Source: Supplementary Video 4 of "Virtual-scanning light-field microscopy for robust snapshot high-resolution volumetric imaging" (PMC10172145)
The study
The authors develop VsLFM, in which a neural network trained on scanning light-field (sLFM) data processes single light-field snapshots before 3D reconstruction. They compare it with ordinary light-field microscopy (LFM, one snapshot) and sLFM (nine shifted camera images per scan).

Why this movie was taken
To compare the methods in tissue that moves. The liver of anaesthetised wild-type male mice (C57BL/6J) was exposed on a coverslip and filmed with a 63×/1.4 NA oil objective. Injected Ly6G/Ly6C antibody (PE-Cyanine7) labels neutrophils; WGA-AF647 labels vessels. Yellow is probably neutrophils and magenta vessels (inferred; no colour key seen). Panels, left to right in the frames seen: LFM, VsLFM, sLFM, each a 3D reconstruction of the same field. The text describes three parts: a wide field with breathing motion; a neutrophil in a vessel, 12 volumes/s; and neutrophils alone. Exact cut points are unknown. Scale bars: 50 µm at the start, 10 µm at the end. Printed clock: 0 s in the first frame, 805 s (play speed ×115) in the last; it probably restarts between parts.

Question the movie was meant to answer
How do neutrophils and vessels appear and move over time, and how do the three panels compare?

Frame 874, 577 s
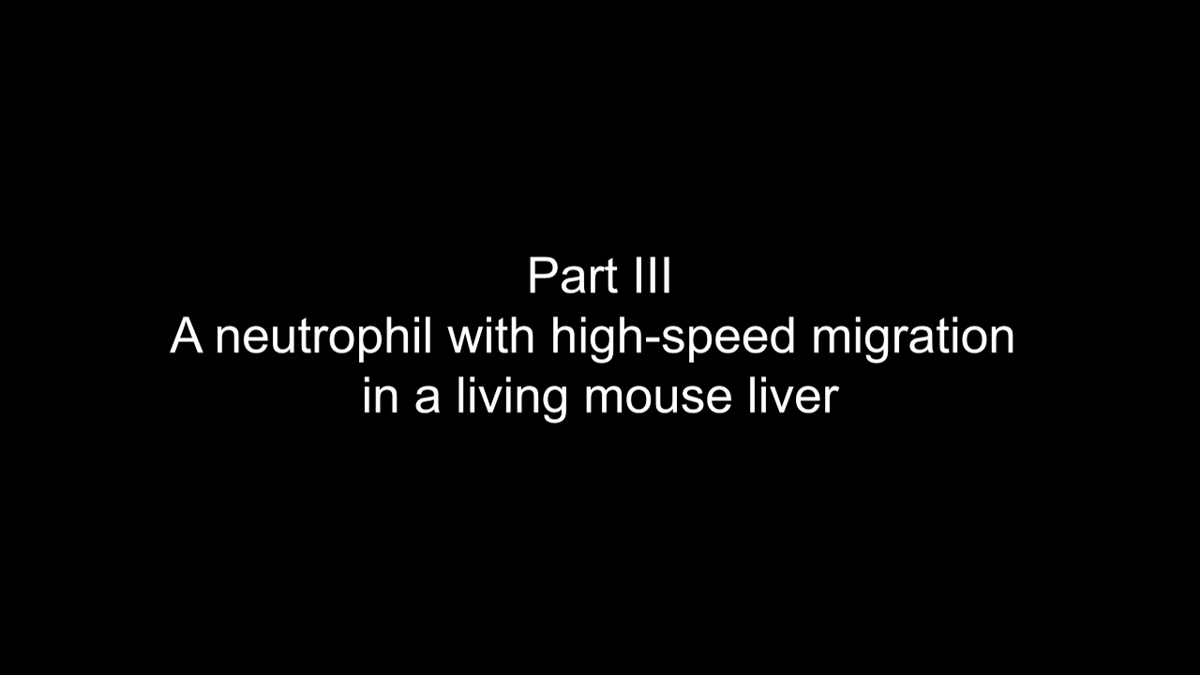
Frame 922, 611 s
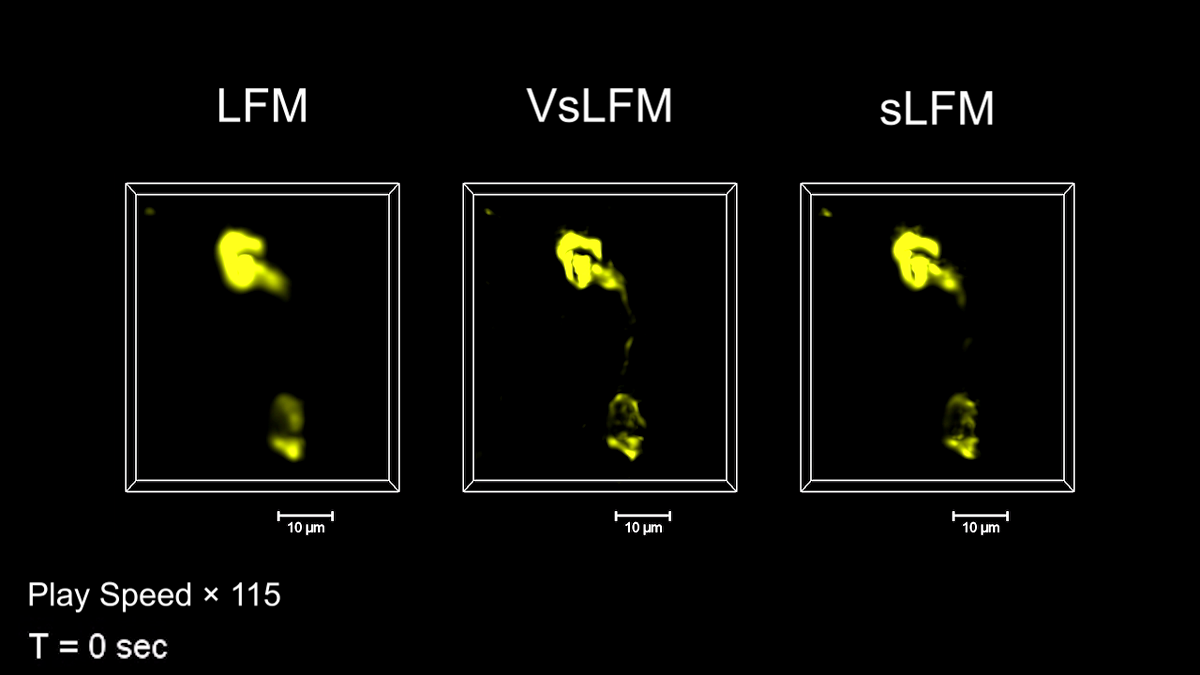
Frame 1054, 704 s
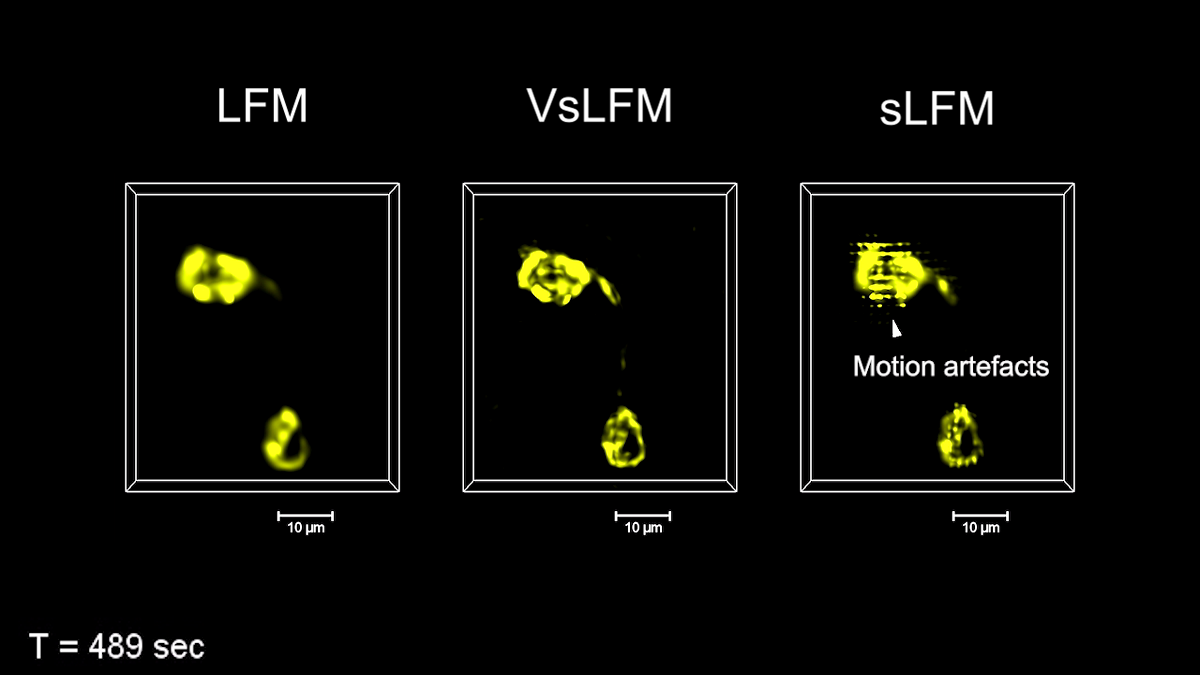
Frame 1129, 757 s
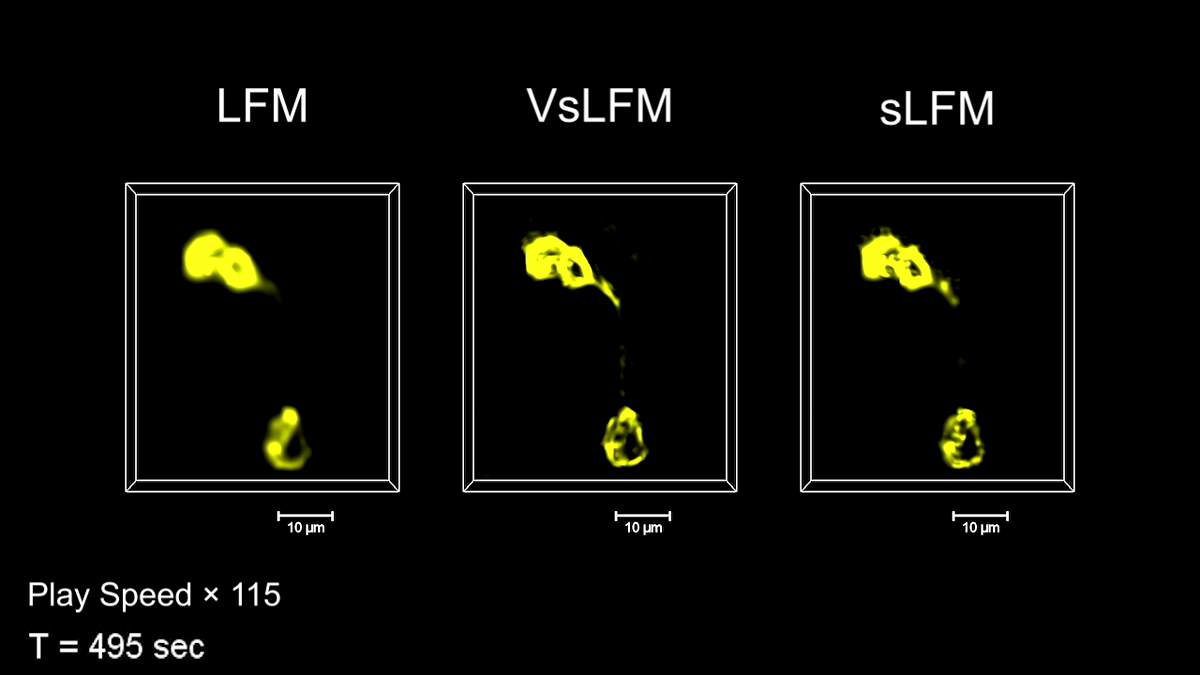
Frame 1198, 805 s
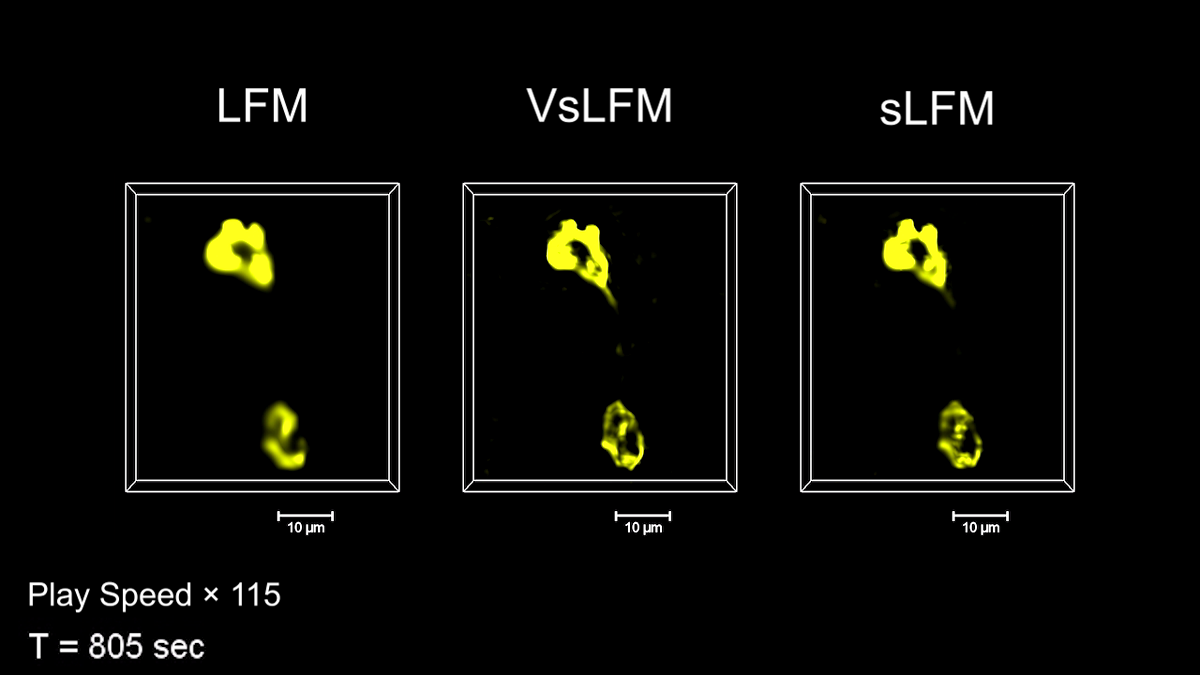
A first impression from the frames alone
A cell that barely travels over 13 minutes makes repeated fast, local movements. In sLFM the upper body bands slightly at 397 s, strongly at 489 s and again at 509-523 s, then weakly at 551-565 s. It is clean at 495 s and later. The stub and lower cell are much less disturbed in the same scans, so whole-tissue breathing motion is a poor explanation. In sLFM, banding means the object changed between the sub-images of one scan. If the scan took under a second here, as at 12 images/s, this motion is far faster than crawling (typically 10-20 µm/min in other work). Candidates are flutter or collisions in blood flow, sudden adhesion release, or quick myosin contraction. The authors' 'high-speed migration' may therefore describe intermittent jerks rather than travel.

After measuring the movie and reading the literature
A nearly stationary liver neutrophil moves in local jerks
In a living mouse liver, one white blood cell that ends about 2 µm from where it started changed position or shape by roughly 1–3 µm during single scans in 7 of 61 sampled scans while its neighbour stayed nearly still, but neither the speed nor the cause can be settled from this movie.

What cannot be settled comes first. The duration of a scan in Part III is not in any material I could open, the nine raw sub-images are not public here, and there is no flow or vessel channel. So the speed and cause of the motion below are untested.

Two Ly6G/Ly6C-labelled cells, probably neutrophils, lie about 30 µm apart in a mouse liver. The authors use the upper one as an example of 'high-speed migration'. The first reader noticed that it barely travels, yet repeatedly shows the bands that scanning light-field microscopy makes when something changes during its nine-image scan.

The bands are real in this one cell. Seven of 61 sampled scans, in about four episodes between 397 and 564 s, show signal 0.9–2.9 µm outside the outline seen in the simultaneous snapshot, against a usual 0.4 µm. Their clearest spacing matches the microlens pitch. The 397 and 466 s scans are the weakest. Scans at 480 and 495 s are clean.

The neighbour is a useful control. In simulations it would show 1.5 µm of motion in any tested direction, but not reliably 1 µm. It shows no row banding, though a weak sideways signal at 489 s suggests some shared motion then. The snapshots agree: between 489 and 495 s the body moves about 2.6 µm in plain light-field images, while the neighbour moves 0.1–0.3 µm. Brightness does not explain the bands, since saturation does not rise with them. Net displacement over the movie is about 2 µm.

Some results do not help. Banding does not correlate with movement between samples, and several large steps come without it. A neutrophil with a retraction fibre in Video 5 showed no comparable jerk.

Speed is the weak point. Clean neighbours of the 489 s scan mean that one scan fits within one volume interval, which the clock suggests is 5.75 s but does not fix. That gives at least 20–30 µm/min, within reach of a fast protrusion. Only a scan of about 0.75 s, hinted at by the clocks, would make it far faster than crawling.

Fig. 5d already plots the 489 s event and reads it as fast motion of this cell. What remains new is the count, the still neighbour and the small net travel. Small jumps of tethered neutrophils are known from flow chambers. This is a modest refinement of a published example, from one cell, with no mechanism.

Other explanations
1. Ordinary protrusion or crawling during a scan lasting seconds. For: the lower speed bound, 20–30 µm/min, allows it. Against: most steps are only 0.4 µm per 13.8 s; cadence arithmetic hints at a shorter scan. About 0.35. It would leave the local motion real but remove the claim of unusual speed.
2. Whole-tissue motion. For: lower-cell x-comb z 3.1 and beading at 489 s; about 1 µm would escape detection. Against: the lower cell would show 1.5 µm in any tested direction, and it moves 0.1–0.3 µm while the body moves 2.6 µm. About 0.05 as main cause; a small contribution at 489 s is likely.
3. Saturation or registration error in bright objects. For: the body is brighter than the lower cell. Against: saturation does not rise with ghost extent (rho −0.25, p 0.054); 495 s is clean at 0.69 saturated and 489 s banded at 0.46. About 0.04.
4. VsLFM network artefact. Against: the same 489–495 s displacement is measured in plain LFM. About 0.01.

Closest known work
Nearest is the source, PMC10172145 (opened): same cell, same 488.8 s artefact, read as high-speed migration. Left as new: the count of banded scans, the neighbour as control, and the small net travel.
PMC4928115 (opened): rolling mouse neutrophils make 'microjumps' when a tether breaks; displacement 1.7 times the following one (n = 22). Same: abrupt small jumps of a neutrophil with a thin attachment. Differs: in vitro flow chamber, cells rolling, tether break seen.
PMC11994454 (opened): liver neutrophils migrating along vessels with fibre breakage; the passages read describe no jerks of a stationary cell.
PMC5770890 (opened): liver neutrophil crawling at 1 frame/min, too slow to see this.
PMC8230032, PMC3808352, PMC10431918 (abstracts only): tether mechanics, uropod retraction, detachment.

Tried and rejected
Against or not supporting: ghost extent does not correlate with sampled body step (rho 0.14–0.19, p 0.15–0.28). Large steps at 79, 245 and 410 s (about 1.5–1.8 µm) come without banding. The lower cell's x-comb at 489 s and weak stub banding. Video 5 did not repeat it. LFM lower-cell steps of 2–4 µm at 397, 410, 551 and 245 s at low thresholds mostly fall to 0.2–0.4 µm at the highest (1.2 µm at 245 s), so they are probably mask fragmentation, and I rely on LFM only for 489–495 s. Rejected: Video 5 jumps at frames 521–535 as tail segmentation; a scan of tens of seconds, because clean scans flank 489 s. No event rate is given, because two of three frames were not decoded.

